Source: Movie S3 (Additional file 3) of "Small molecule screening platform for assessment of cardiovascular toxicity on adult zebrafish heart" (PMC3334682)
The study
The authors isolate whole hearts from adult (4-6 months) wild-type AB zebrafish, keep them beating ex vivo, add small molecules to the dish, and record heartbeat or calcium to test for cardiac effects.

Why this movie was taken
It is the vehicle-control recording, to be compared with a movie of a compound-treated heart. It shows one isolated heart in Krebs buffer and after addition of DMSO, the control treatment. It appears to be transmitted-light (bright-field) imaging; no fluorescent marker is described, and the background colour (orange in the first frame, grey in the last) is not explained. There is a single panel with no labels, clock or scale bar. The moment of DMSO addition, its concentration, the temperature (28 or 37°C in the study) and whether this heart was embedded in agarose are not stated. Heartbeats in the study were recorded at 5 Hz, but it is unsure whether this applies here; about half of the 977 frames are duplicates.

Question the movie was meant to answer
How does the isolated heart beat in buffer, and does its beating differ after DMSO is added?

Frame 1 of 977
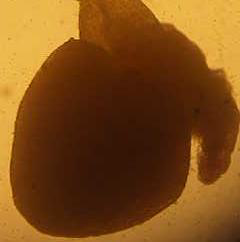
This is a whole adult zebrafish heart, cut off from its nerves and circulation but still able to pace itself. The large, smooth-walled chamber is the ventricle. It is the most opaque part because a thick spongy mesh of muscle, probably with some trapped blood, absorbs the light. The paler stump at its base is most likely the bulbus arteriosus, the elastic outflow chamber, and the thinner, ragged-edged lobe hanging beside the ventricle is most likely the atrium.

In the zebrafish heart, pacemaker cells where the sinus venosus meets the atrium depolarise spontaneously. The impulse crosses the atrium, is delayed at the atrioventricular canal, then spreads through the ventricle, where calcium entry triggers contraction. With no vagal or sympathetic input, the rate depends on the pacemaker itself, temperature and the bath. Adding DMSO therefore asks whether the solvent alone disturbs pacing, conduction or contraction, the baseline against which a compound must be judged.

The heart presumably sits in Krebs buffer now. Its ventricle is broad and rounded, with a clear gap separating it from the free tip of the atrium, which would fit a relaxed, filled ventricle. One frame cannot establish the phase of the beat, or even that the heart is beating; that needs repeated changes in the chamber outlines.

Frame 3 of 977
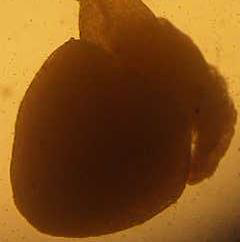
The atrium moves first while the ventricle stays at rest, the first sign that this isolated heart is mechanically active. The free atrial lobe bends inward until its tip meets the ventricle, almost closing the gap, while the shoulder above it flattens slightly. The ventricle's free wall and apex barely change, so this is local atrial motion, not drift of the whole heart.

The likeliest cause is atrial systole: an impulse spreads through the thin atrial wall, calcium enters the myocytes, and their shortening curls the lobe toward its attachment. The still ventricle would fit the normal atrioventricular delay, which lets atrial emptying precede ventricular contraction. However, the lobe shifts more than it shrinks, so atrial relaxation or recoil remains possible until a full cycle is seen.

The gap cited earlier as fitting a filled ventricle says little about ventricular phase, because atrial movement alone closes it.

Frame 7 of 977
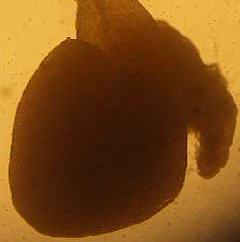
The heart is part-way through recovery from a full beat. After the atrium closed against it, the ventricle narrowed by about two to three percent within the next two frames (by frame 5) while the bulbus leaned away from the atrium; by frame 7 the ventricle has regained roughly half of that width. This order fits an impulse that crosses the atrium first, is held at the atrioventricular canal, then triggers calcium entry and shortening in the ventricle.

The atrium is now relaxing. Its outer wall and shoulder move back outward and its free lobe swings off the ventricle, so the cleft reopens. The inward curl was therefore most likely atrial systole, and the open cleft marks atrial relaxation and the ventricle drawing away, not atrial contraction. Without venous return, the atrium probably refills by elastic recoil, taking up bath fluid or what is trapped inside, helped perhaps by the ventricle and valve plane pulling on it.

Much of the ventricle's movement is a lean of its base, so the true shortening is small. One beat shows the order; a second is needed to show that the coupling repeats.

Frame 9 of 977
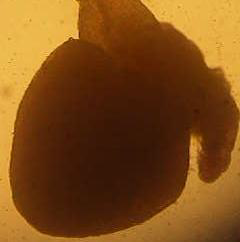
Both chambers finish relaxing. The ventricle regains the last one percent or so of its width, returning to the size it had at frame 1, and the atrium's outer wall and shoulder move outward to their resting place. The bulbus and ventricular base lean back toward the atrium, undoing the tilt that came with the ventricular beat, while the apex stays nearly still. The slight drop of the free atrial lobe belongs to the same return.

This recovery takes longer than the contraction did: the walls pulled in within one or two frames but need about four to come back. That is expected of heart muscle, in which calcium is released quickly and shortens the myocytes, but must be pumped back into its stores or out of the cell before the muscle can lengthen. Elastic recoil of the stretched wall probably completes the return.

The whole organ rocks about its apex with each beat, probably because the base is free to move while the apex rests or sticks. Wall displacement therefore overstates ventricular shortening, and width is the better guide.

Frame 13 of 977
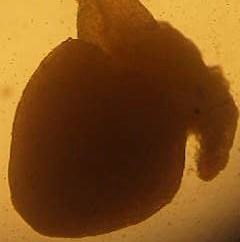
The heart delivers its second beat, about eight frames after the first, so the chamber order repeats. The atrium goes first: its outer wall and shoulder draw in at frame 11. The ventricle follows by frame 13, where its wall facing the atrium and the lower shoulder on that side pull inward and the chamber is about two percent narrower than at rest. The atrial shoulder is already moving outward again by then, as it would if the atrium relaxes and refills during ventricular systole.

The repeat makes atrioventricular coupling likely: an atrial impulse delayed at the canal, then ventricular activation. The atrium did not close the cleft in the frames of this beat, probably because its closure is brief and fell between samples, not because its contraction was weaker.

The ventricle's opposite wall shifts outward while the apex stays put, so part of the step is rocking. The bulbus leans away from the atrium as a whole, without visible swelling, so there is no sign that it receives ejected fluid.

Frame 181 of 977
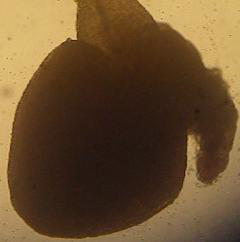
The isolated heart has beaten about 21 more times, with the atrium leading and the ventricle narrowing by about two percent just after it. The usual interval is six to eight frames, averaging about seven. Twice, around frames 33–57 and 77–101, it lengthens to 12 frames for two beats in a row. During these pauses both chambers sit relaxed at a plateau, while the contraction and the early recovery keep their usual speed. The delay therefore lies before the atrium fires, so the pacemaker or its exit into the atrium most likely slows or skips; a block at the atrioventricular canal would have left atrial beats without ventricular ones.

The atrium often closes the cleft only on every second beat as sampled, because the closure is brief and the beat is covered by only about four distinct images.

The ventricle keeps its mid-width, with no sign of contracture or swelling, although it has shifted slightly away from the atrium. Fine particles now fringe the atrial tip, possibly blood cells or bath debris. Tissue and bath change tone together and gradually, which probably reflects the camera and cannot date the DMSO addition.

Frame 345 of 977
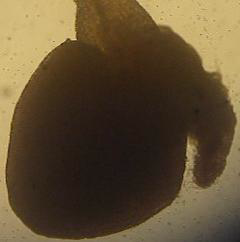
The heart slows. Up to about frame 300 it keeps its interval of about seven frames, broken by pauses of 10–12 frames near 207–219 and 233–255. From frame 305 every interval to the end of this stretch is 12 frames, a fall in rate of roughly 40 percent. The atrium and the ventricle slow together, and the extra time is spent at rest between beats, so the change most likely arises in the pacemaker or in how its impulse leaves the sinoatrial ring. Cooling, loss of stretch on the atrium, ageing of the preparation or something added to the bath could each cause it; in isolated zebrafish pacemaker tissue, slackness lowers the rate and makes it irregular [PMC8919049].

The beat itself is ordered. In the one ending here, the atrium's shoulder and outer wall draw in first, then the ventricle's facing wall pulls away and the cleft reopens, and both return more gradually. The ventricle's opposite wall moves outward too, but the chamber still narrows by about two percent.

The ventricle keeps its mid-width and rounded outline. The atrial lobe hangs slightly lower, probably from settling or a loss of support. Whether DMSO is already present remains unknown.

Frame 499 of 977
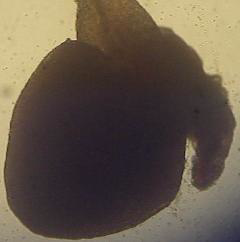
The heart stays at its slower pace, with most intervals 10–12 frames, apart from two short cycles of eight and six frames near 375–389. Those early beats are also led by the atrium, so they probably come from the pacemaker region or elsewhere in the atrium rather than the ventricle.

The image brightens abruptly from frame 469, peaks near 475 and settles by about 490 at a slightly higher level, as after a change in lighting or exposure. The heart beats through it without a missed or early beat, and neighbouring bath particles keep their arrangement, so nothing shows fluid being added at that moment, though a gentle addition could be missed.

In the beat ending here, the atrium's outer wall draws in, then the ventricle's facing wall pulls away and the cleft widens. The opposite wall moves little this time, leaving a net narrowing of about two percent. That is weak ventricular shortening, not displacement alone, though ejection is still not shown.

At rest, the ventricle keeps its mid-width. The atrial lobe hangs lower, with its tip nearer the ventricle; settling or altered filling is likelier than lost contractility, since the lobe still moves actively. More particles lie beside the lower ventricle, perhaps shed blood cells.

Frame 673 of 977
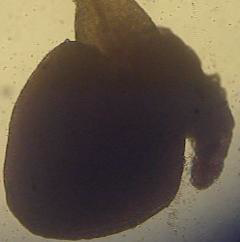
The isolated heart keeps its beat order and resting form, but its rhythm is less even. Most cycles still last 10–12 frames, while short ones of six to eight frames come in small groups near 503–519, 543–549 and 595–609. The atrium leads these early beats too and the ventricle follows each one, so conduction through the atrioventricular canal copes with the shorter interval and the irregularity most likely starts in the pacemaker or atrium. Similar short and long cycles have occurred before, so nothing here marks a new effect.

In the beat ending here, the atrium's outer wall draws in quickly and the cleft narrows. The ventricle's facing wall then pulls away and the cleft reopens, with a net narrowing of about two percent. Both chambers return more slowly, as expected when calcium release shortens the myocytes faster than calcium removal and elastic recoil relax them. Ejection is still not shown.

At rest, the ventricle keeps its width and rounded outline, and the atrial lobe has stopped its earlier sagging, arguing against progressive contracture or dilation. More particles collect in the cleft and below the ventricle, probably blood cells shed from the heart, although bath debris is possible. If DMSO is already present, it has caused no obvious mechanical change; its timing remains unknown.

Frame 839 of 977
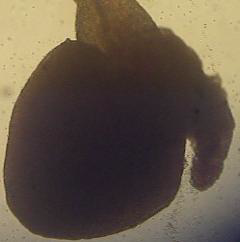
The isolated heart keeps its working state over about 15 more beats. It begins with three short cycles of six to eight frames near 681–703, each led by the atrium and followed by the ventricle, then settles into one of its steadiest stretches, with 10–14 frames between beats and most at 12. A pacemaker that returns to an even pace after such a burst is not failing, though it still runs slower than at the start.

The atrium leads: its outer wall draws in and the cleft narrows quickly. The ventricle's facing wall then pulls away, narrowing the chamber by about two percent, while its opposite wall hardly moves and the bulbus leans. Both chambers then return more slowly. The ventricle is thus still activated after the atrium, but its weak shortening shows no clear ejection, perhaps because it has little circulating volume to load and stretch it.

At rest, the outlines of the ventricle and atrium nearly match those at frame 673, which argues against calcium-overload contracture, swelling or progressive stretching. Particles have become denser and more spread out below the cleft, as if more blood cells were shed and stirred by the beating, though bath debris remains possible. If DMSO is present by now, the heart tolerates it mechanically.

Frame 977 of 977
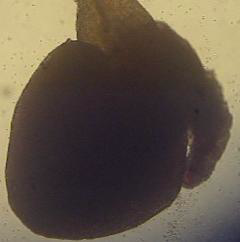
The isolated heart ends in atrial systole, with its ordered beat intact. The atrium's outer wall has just drawn in and its shoulder flattened, while the tip curls onto the ventricle and shrinks the cleft to a slit. The same posture began the preceding beat, 12 frames earlier: the cleft then reopened abruptly as the ventricle narrowed by about two percent, and both chambers recovered gradually. Fast inward curling and slow outward recovery fit active myocyte shortening followed by relaxation and refilling.

The heart was also moved from outside. Around frames 869–879 and again at 973 the whole organ jumps, and bath particles shift with it in the largest jumps, so the dish or stage was probably knocked. The slightly different position of the ventricle's far wall since frame 839 reflects this displacement rather than a change in the chamber. Short cycles near 869–875 and 923–931 interrupt an otherwise usual interval of about 12 frames; the first coincides with the jolt, so stretch of the atrium could have triggered it, but similar early beats occurred without one.

If DMSO was added by now, the vehicle has not stopped pacing, broken atrioventricular coupling or caused contracture. The unmarked addition still prevents a firm before-and-after comparison.

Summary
The isolated adult zebrafish heart paces itself. Pacemaker cells, known to form a ring where the sinus venosus meets the atrium [PMC3473062], probably start each impulse. It crosses the atrium, is delayed at the atrioventricular canal, then activates the ventricle. Across about 100 beats, the atrium draws in one distinct image before the ventricle in roughly nine of ten, and both recover more slowly than they contract. Almost every atrial beat is followed by a ventricular one.

The rate does not stay the same. Beats usually come about seven frames apart until about frame 300, with a few pauses of 10–12 frames. From frame 305 most come 10–12 frames apart, with occasional groups of six to eight. The contraction and early recovery keep their speed; the added time is spent at rest. Atrial closures alone mislead early on, because the brief closure is often sampled only on every second beat.

The ventricle narrows by about two percent per beat throughout, and ejection was never shown. Its mid-width stays within about one percent, while its apical part looks a few percent broader by mid-movie, which tilt could explain. The atrial lobe sags mainly between about frames 200 and 450. The whole heart is jolted near frames 869–879 and 973.

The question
Partly. In this movie the heart beats spontaneously, atrium before ventricle, and slows near frame 305, by roughly 40 percent when the usual intervals are compared. If distinct images were taken at 5 Hz, that would be about 85 falling to 50 beats per minute, but the frame rate is not confirmed.

The abrupt brightening at frames 469–489 looks like an exposure or lighting change; no bath movement or disturbed beat accompanies it. If it does mark the DMSO addition, the vehicle changed little: the mean interval is 10.7 frames both between frame 299 and the step and after it, with the same chamber order and ventricular shortening. The slowing came well before the step. If DMSO was added earlier, it could have contributed to the slowing, and the movie cannot tell. In isolated zebrafish hearts studied elsewhere, DMSO vehicle did not change rate or its variability [PMC8919049].

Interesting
1. The pacemaker switches between two cycle lengths, about seven and 12 frames, before settling mostly on the longer. The ratio is nearer 1.7 than 2, so simple two-to-one exit block fits poorly; a shift between pacemaker sites or slowed pacemaker depolarisation are possible. The companion movie with clofilium keeps a steady 6.5 frames per beat, so the recording method does not by itself create such jumps. The switch is clear, its cause is not. An electrocardiogram with bath temperature and optical mapping of the sinoatrial ring would decide.

2. The atrial lobe sags and the ventricle shifts away from it over the first half, when the slowing occurs. Slack may unload the pacemaker: elsewhere, light stretch of zebrafish sinoatrial tissue raised its rate and made it much more regular [PMC8919049]. The link here is a guess. Gently tensioning the atrium should restore the shorter cycle if it is right.

3. The ventricle shortens far less than the atrium. Low filling, poor oxygen supply to thick muscle, or shortening hidden inside an opaque chamber could explain it. Perfusing at controlled filling pressure and oxygen while imaging wall motion and calcium would test these. Particles gathering below the cleft may be blood cells leaking out; red-cell labelling would show this.

